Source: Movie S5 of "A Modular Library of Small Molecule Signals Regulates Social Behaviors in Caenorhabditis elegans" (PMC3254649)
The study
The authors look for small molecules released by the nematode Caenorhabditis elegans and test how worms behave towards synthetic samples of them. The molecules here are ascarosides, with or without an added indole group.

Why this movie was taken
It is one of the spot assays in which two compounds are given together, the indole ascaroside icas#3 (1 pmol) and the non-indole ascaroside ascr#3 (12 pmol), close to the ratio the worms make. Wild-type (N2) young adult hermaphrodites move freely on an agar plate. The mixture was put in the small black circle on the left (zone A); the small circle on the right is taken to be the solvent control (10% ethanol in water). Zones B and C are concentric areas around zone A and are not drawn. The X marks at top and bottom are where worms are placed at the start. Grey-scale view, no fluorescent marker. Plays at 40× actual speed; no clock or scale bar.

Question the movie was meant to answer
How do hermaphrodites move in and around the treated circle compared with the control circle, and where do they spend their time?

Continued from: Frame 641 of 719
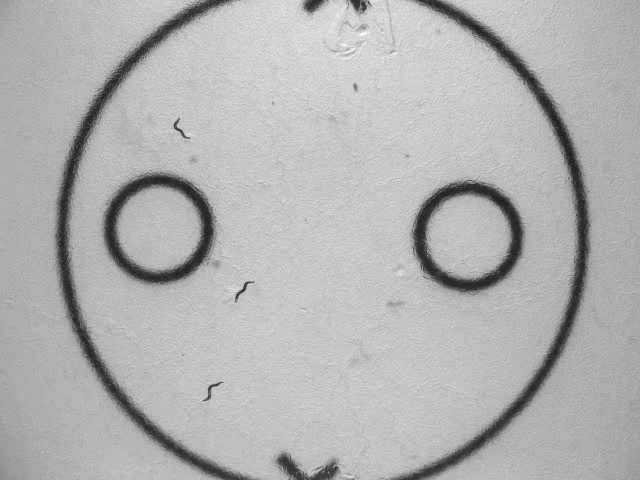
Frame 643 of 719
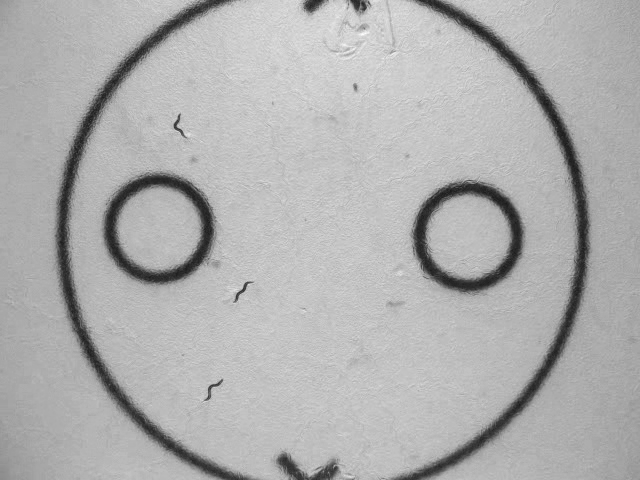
The upper dweller makes the only clear move, a small one: its tail end extends away from zone A by roughly a fifth of its length as the body straightens, while its midbody shifts by less than a tenth. The motor circuit has probably produced a small tail-first adjustment rather than a full backward step. Similar outward slides earlier did not become escape, so this fits continued dwelling unless it carries on.

The lower dweller shifts by less than a tenth of its length and keeps its shallow wave. The entering hermaphrodite pushes its head inward by less than a tenth of a body length, so its forward drive remains low. Neither small circle is entered, and so short a stretch adds little about icas#3 and ascr#3.

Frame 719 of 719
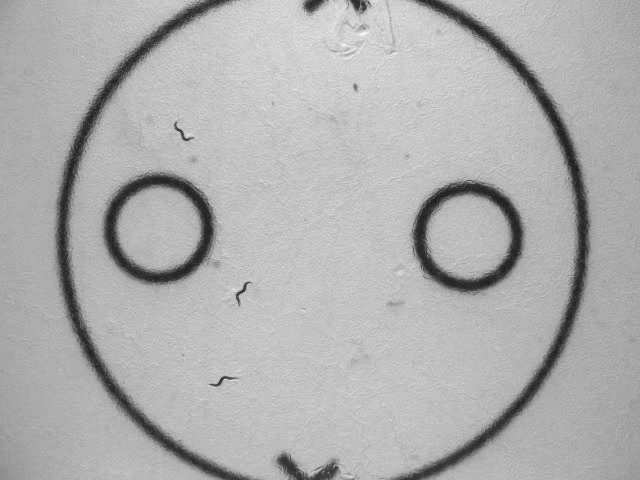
The entering hermaphrodite shifts from broken forward crawling to local movement. It gains about two-thirds of a body length, bends its course toward the centre rather than the spot, then twice slips back by about a fifth of a body length, with a slow advance in between, while its body keeps bending. Forward drive has probably fallen again, with weak backward steps, but this is too brief to call sustained dwelling. It stalls about three and a half body lengths from zone A's rim, well over twice as far out as the dwellers, so a shared cue threshold is not supported.

The upper dweller ends a little nearer the treated circle, cancelling its earlier outward shift. The lower one curls its head beside fine grooves in the agar, probably marks of its repeated sweeps.

The movie ends with three worms in the treated half, none in the control half and no visible entry into zone A. Retention around the spot would fit icas#3 attraction checked by ascr#3 avoidance, but two long-staying worms cannot establish it, and spontaneous quiescence remains possible.

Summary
C. elegans hermaphrodites sample the agar with head sensory neurons, whose input adjusts the circuits for forward crawling, reversal and turning. Times are frame numbers, because the frame rate is not given.

Early on (1–161), most worms ran across the arena. One crossed the solvent control circle without pausing (about 33–59), and another backed up after its nose met that worm (65–71). One worm stopped outside zone A by 161, reversed several times and became nearly still from about 203. A second settled on another side by 241. Both stayed until the end (719), about 78% and 66% of the movie, with midbodies about one and a half body lengths from the rim. Their heads kept sweeping while their tails hardly moved, so forward drive was probably low and the muscles were working.

Other worms passed through or left. A third came within about half a body length of the rim (403), reversed, tried again (421), reversed a second time, made a sharp omega-like turn (425–427) and left the arena (by 493). A late entrant (565–597) slowed about three and a half body lengths from the rim (719). The cause of the dwelling remains unproven.

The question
The movie answers this partly. No worm visibly entered zone A. Two hermaphrodites spent most of the movie just outside it (241, 401, 565, 719), whereas the control circle was crossed without stopping and nobody settled near it. Time was therefore spent around the treated spot rather than inside it. The one other close approach ended in two reversals and departure (403–493).

The same study's movies with icas#3 alone (10 or 100 fmol) look different: worms go into the treated circle and spend long periods inside or on its rim, with similar local head and body movements. Low-travel dwelling thus occurs with icas#3 alone too, and what differs here is that it happens outside the circle. This pattern would fit icas#3 promoting retention while ascr#3 discourages entry, but that is my interpretation: the icas#3 dose also differs, no movie shows ascr#3 alone or solvent in both circles, long residence here rests on two animals, and slowing also occurred far from zone A. Zones B and C are undrawn, so their occupancy cannot be scored.

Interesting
1. Both dwellers held the tail nearly still while the head, the end that had led them in, bent and straightened (379, 553). This could be sampling during suppressed crawling. I am confident of the low travel and of which end is the head. High-magnification tracking and calcium imaging of command interneurons would test the cause, with solvent-only plates showing how often dwelling arises spontaneously.

2. The dwellers settled at nearly the same distance on different sides (241–719), perhaps where attraction and avoidance balance. Confidence is low: there are two worms, a third ran straight through that distance (399–403), and the late entrant stalled much farther out. Varying the icas#3:ascr#3 ratio and mapping stopping distances for many worms should shift the radius if a balance point exists.

3. Worms near the spot responded differently: one reversed twice close to the rim, turned and left while the upper dweller stayed (403–493). Adaptation, feeding state or chance could explain this. The difference is clear, its cause is not. Pre-exposing worms to ascarosides, comparing fed and starved animals, and silencing ADL would help separate these.

